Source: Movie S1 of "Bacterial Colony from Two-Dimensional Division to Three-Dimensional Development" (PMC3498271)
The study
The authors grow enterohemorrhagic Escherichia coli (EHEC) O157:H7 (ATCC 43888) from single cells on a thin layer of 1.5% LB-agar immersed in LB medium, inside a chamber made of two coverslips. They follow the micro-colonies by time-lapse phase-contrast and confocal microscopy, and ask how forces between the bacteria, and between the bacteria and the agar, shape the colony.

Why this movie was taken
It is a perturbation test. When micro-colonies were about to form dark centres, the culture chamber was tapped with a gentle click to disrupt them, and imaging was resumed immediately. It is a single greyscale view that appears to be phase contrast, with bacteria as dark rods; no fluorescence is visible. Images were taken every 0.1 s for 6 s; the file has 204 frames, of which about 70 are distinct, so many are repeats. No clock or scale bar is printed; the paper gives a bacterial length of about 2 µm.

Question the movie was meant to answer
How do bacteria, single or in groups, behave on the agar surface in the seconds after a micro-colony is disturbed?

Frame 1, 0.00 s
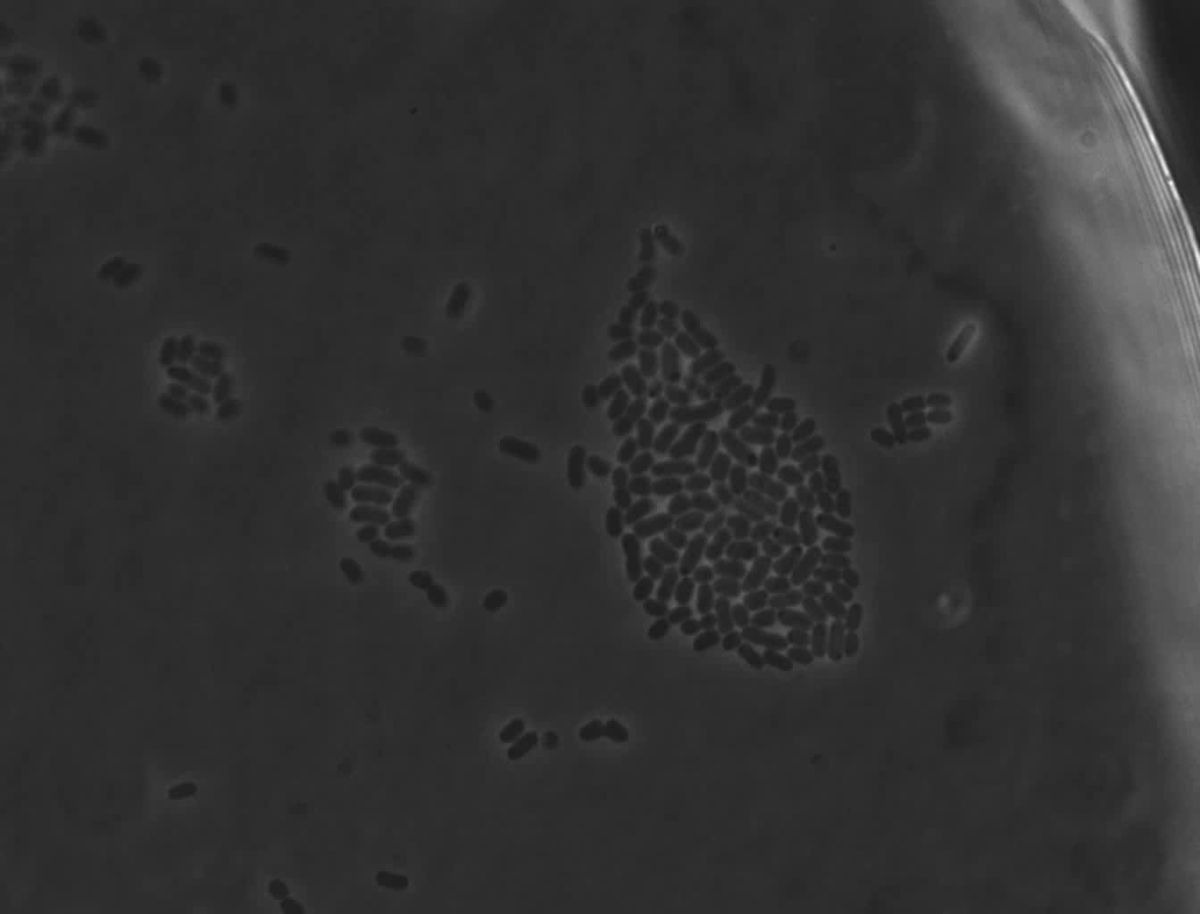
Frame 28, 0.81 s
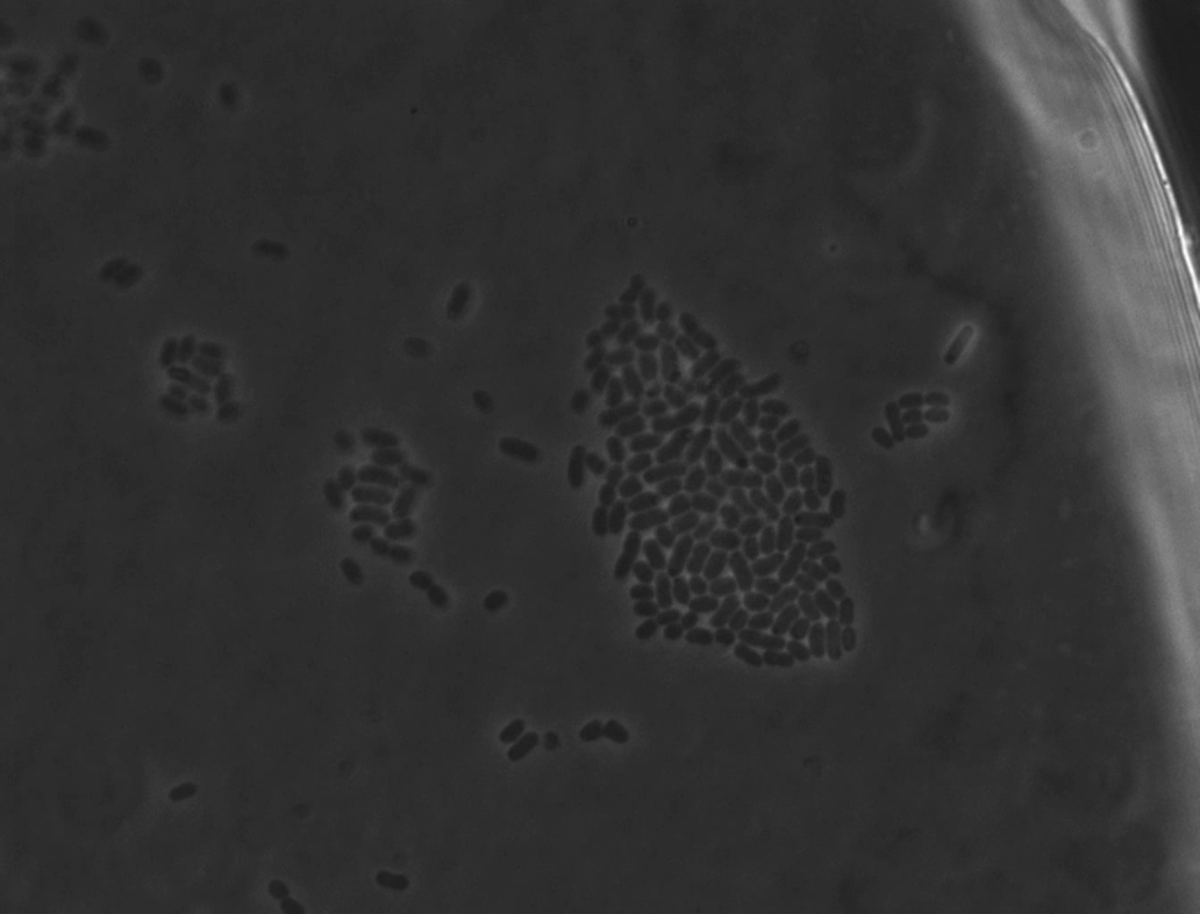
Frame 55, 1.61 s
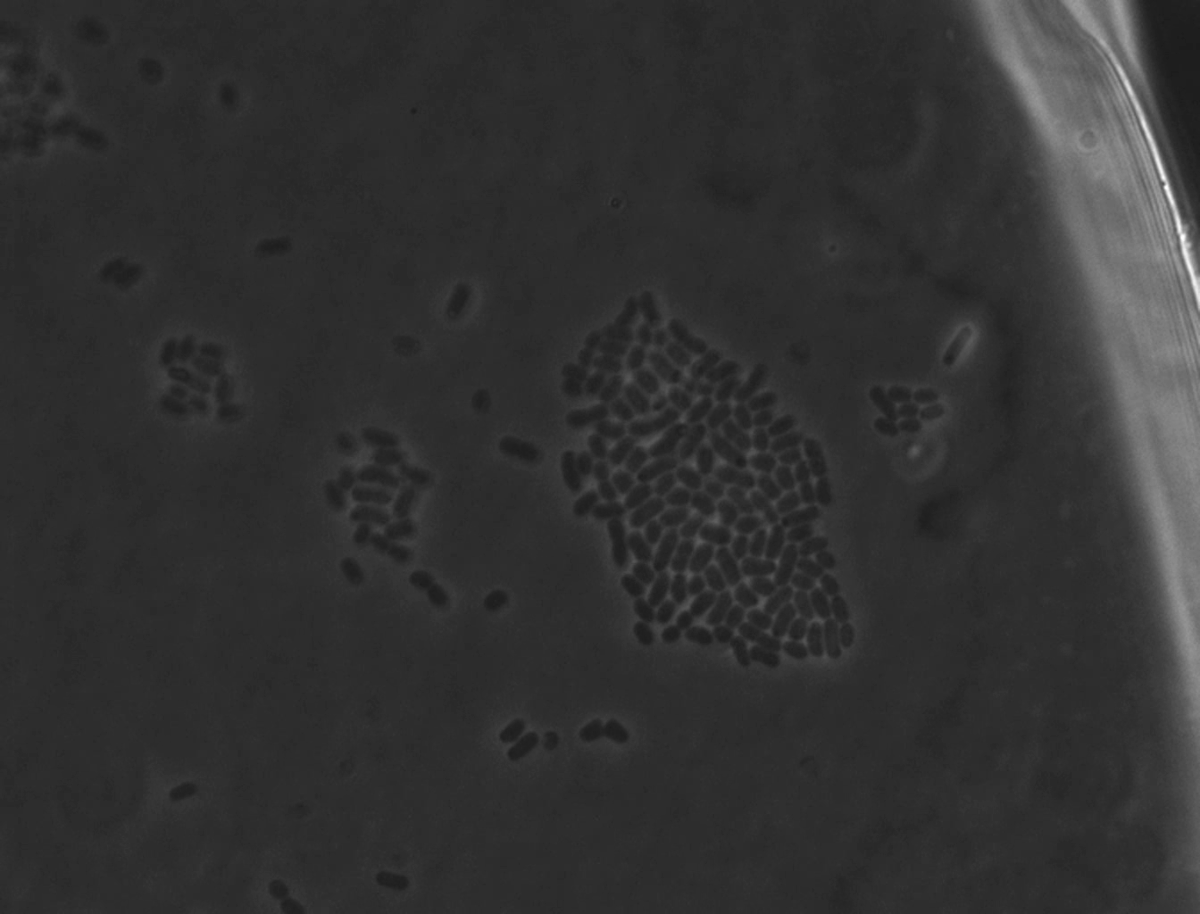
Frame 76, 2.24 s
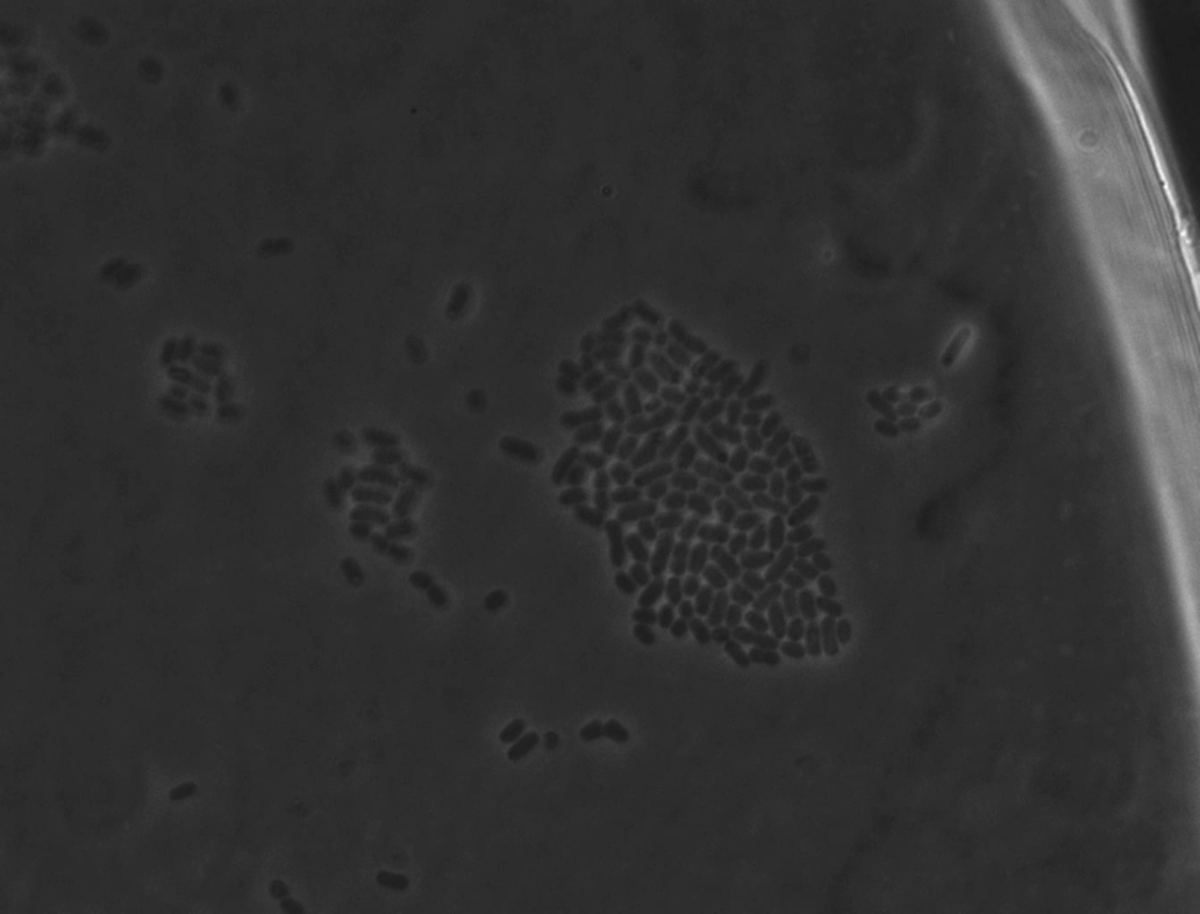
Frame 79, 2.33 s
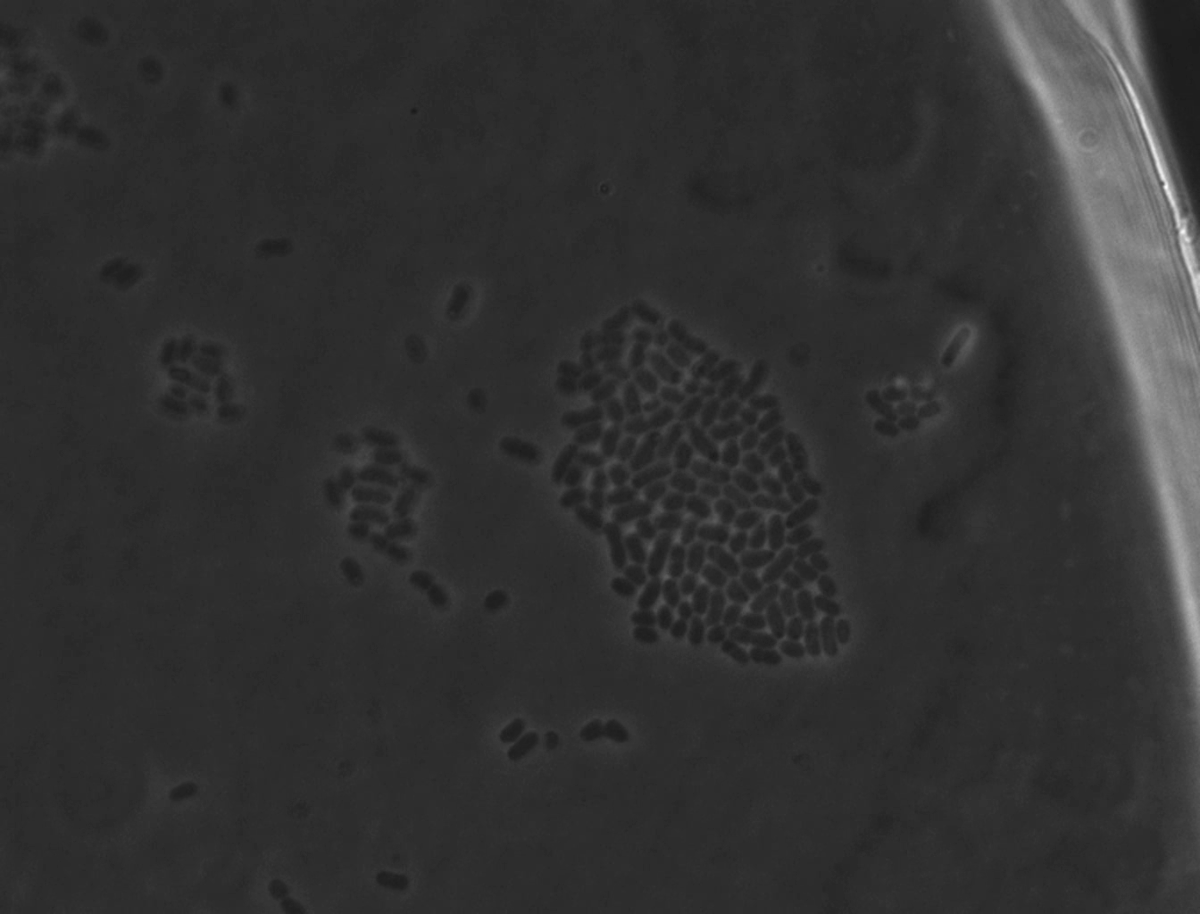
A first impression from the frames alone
A single-layer bacterial sheet rounds up like a two-dimensional liquid drop within six seconds. Seen: the teardrop with a tail becomes nearly round (length-to-width about 1.8 to 1.15 in the earlier notes) at nearly constant area. Cells slide past neighbours and none leaves. Established: growth and division are negligible in six seconds. Inference: something acts as a line tension on the sheet once grip on the agar is loosened, such as adhesins, depletion by secreted polymer, or capillary pull in a thin liquid layer. This implies the original non-round shape was held by grip on the agar against a tension already present. The background asks how disturbed groups behave but does not predict fast rounding.

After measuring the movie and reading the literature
Tapped bacterial sheet becomes round in seconds
In one tapped culture, one flat group of about 150 bacteria on agar drew in its pointed tail and corners and became nearly round within about six seconds, mostly in one fast step, an event that the original paper already reports.

One tap, one movie and one large sheet: that is the whole sample, and the tests of mechanism (repeat taps, mutants, beads, liquid depth) cannot be run here.

The rounding itself is real. The sheet's length-to-width ratio falls from 1.81 to 1.15 with about 1% area change, and its perimeter falls by 16% after the thin tail of the first image has drawn in. Drift and splices are excluded. Counts of 155 and 146 cells in an increasingly blurred sheet neither prove nor disprove that all cells stayed. Two of two stuck clumps keep their shape under the same measure.

It is not a simple liquid drop. The ratio changes little for 2.6 s, falls quickly for one second, rests, and falls again. The fast second carries 58% of the change. A corner holds and then lets go, and the tail draws in by about 5 um in one image step. I read this as an inward pull against uneven grip on the agar; pull and grip are inferred, not measured.

Several results count against or limit this. The sheet drifts 8 um left, as do both tracked particles, so flow probably carries it. A nearby 8-cell group rearranges, but one measure says it rounds and another has it elongating again late, so it is not a second case. A bright interface at the right jumps as the burst begins; the whole-movie correlation vanishes when that burst is removed, leaving a single coincidence. Some blurring is field-wide, so lifting is not shown. Ag43-type adhesion makes growing colonies less round in other work.

Flow alone remains a poor cause: the tip moves against both particles, and the followed particle does not speed up in the burst. Agar recoil is weak, since most isolated cells tested shift only a few pixels. Cohesion, capillarity, depletion and flagellar activity cannot be told apart.

The source paper already reports the event in its text and Fig 8, as a spindle becoming nearly a sphere, and uses it to argue for forces between bacteria and with the agar. Its simulation has repulsion and friction but no attraction. The nearest later work finds tension and sudden release at grip points in growing colonies. What is left as new is a measured, stepwise time course for one sheet, so the score is low.

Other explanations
1. Flow deforms the sheet. For: liquid moves, and both particles and the sheet centroid drift left. Against: neither particle converges on the sheet, the tip moves against them, and the ring's speed is unchanged in the burst. Only 2 particles, perhaps at another height, so local flow at the sheet is untested. About 20% as sole cause; probably explains the leftward drift.
2. Capillary pull by a moving meniscus or thin film. For: the bright band's edge moves over fixed fine lines, and its jump coincides with the burst. Against: one event only, no link outside it; the cells are described as under LB, and an out-of-focus particle passes over the 8-cell group, which suggests liquid deeper than one cell. About 20-25%.
3. Recoil of strained agar, the paper's idea for 4-cell arrays. For: explains retraction on release. Against: most isolated cells tested on the same agar shift only a few pixels; affine fits explain at most about a third of sheet motion in the steps printed. About 10%.
4. Flagellar activity. For: EHEC is motile and cells jiggle. Against: alone it does not predict falling perimeter at fixed area. Untested. About 10% as main driver.
5. Artefact of drift, splice, focus or segmentation. Drift and splices excluded; a field-wide focus change exists but cannot move the tip by 16 um. Under 2%.

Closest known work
Nearest: PMC3498271 (source, opened). Same event and same broad reading (forces between bacteria and with agar). Left as new: only the measured time course and the explicit tension-plus-pinning reading, from 1 sheet.
PMC5856753 (opened at passages): growing E. coli and P. aeruginosa microcolonies; discrete grip points under tension, force drops when a pole moves abruptly, asymmetric adhesion gives rounder colonies. Different: driven by growth, not a sheet rounding in seconds.
PMC5822344 (opened at passages): cohesive E. coli rafts at an air-liquid interface, merging, partial rearrangement, droplet comparison. Different: largely rigid rafts.
PMC6170782 (opened at passages): Ag43 adhesion makes growing colonies less circular, against a simple 'adhesion rounds colonies' rule.
PMC4208374 (opened at passages): friction and compression in growing microcolonies; no tap.
PMC11187914 and PMC4565587 (not opened, search openings only): liquid-like adhesion dynamics; gonococci forming spherical microcolonies within hours.

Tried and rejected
Interface as a repeated driver: dropped, since the correlation disappears without the burst. The 8-cell group as a second rounding: dropped as secure evidence because two measures disagree late in the movie. Sheet lifting: weakened, since stuck clumps also lose dark area. Stage drift: 0.6 px or less. Splices: regular triplets. First optical-flow run gave plots but no numbers and was replaced by one checked on a 3 px shift. Early windows for the small groups failed. A closed-outline measure of the left clump jumped from 2.03 to 1.35 between f51 and f66; the all-pixel measure at two thresholds stays at 1.53-1.63, so I treat it as a segmentation break. Brightest-spot tracking was unreliable, replaced by a local tracker. One interface value at f57 is an outlier where the particle crosses that row. No exponential was fitted.

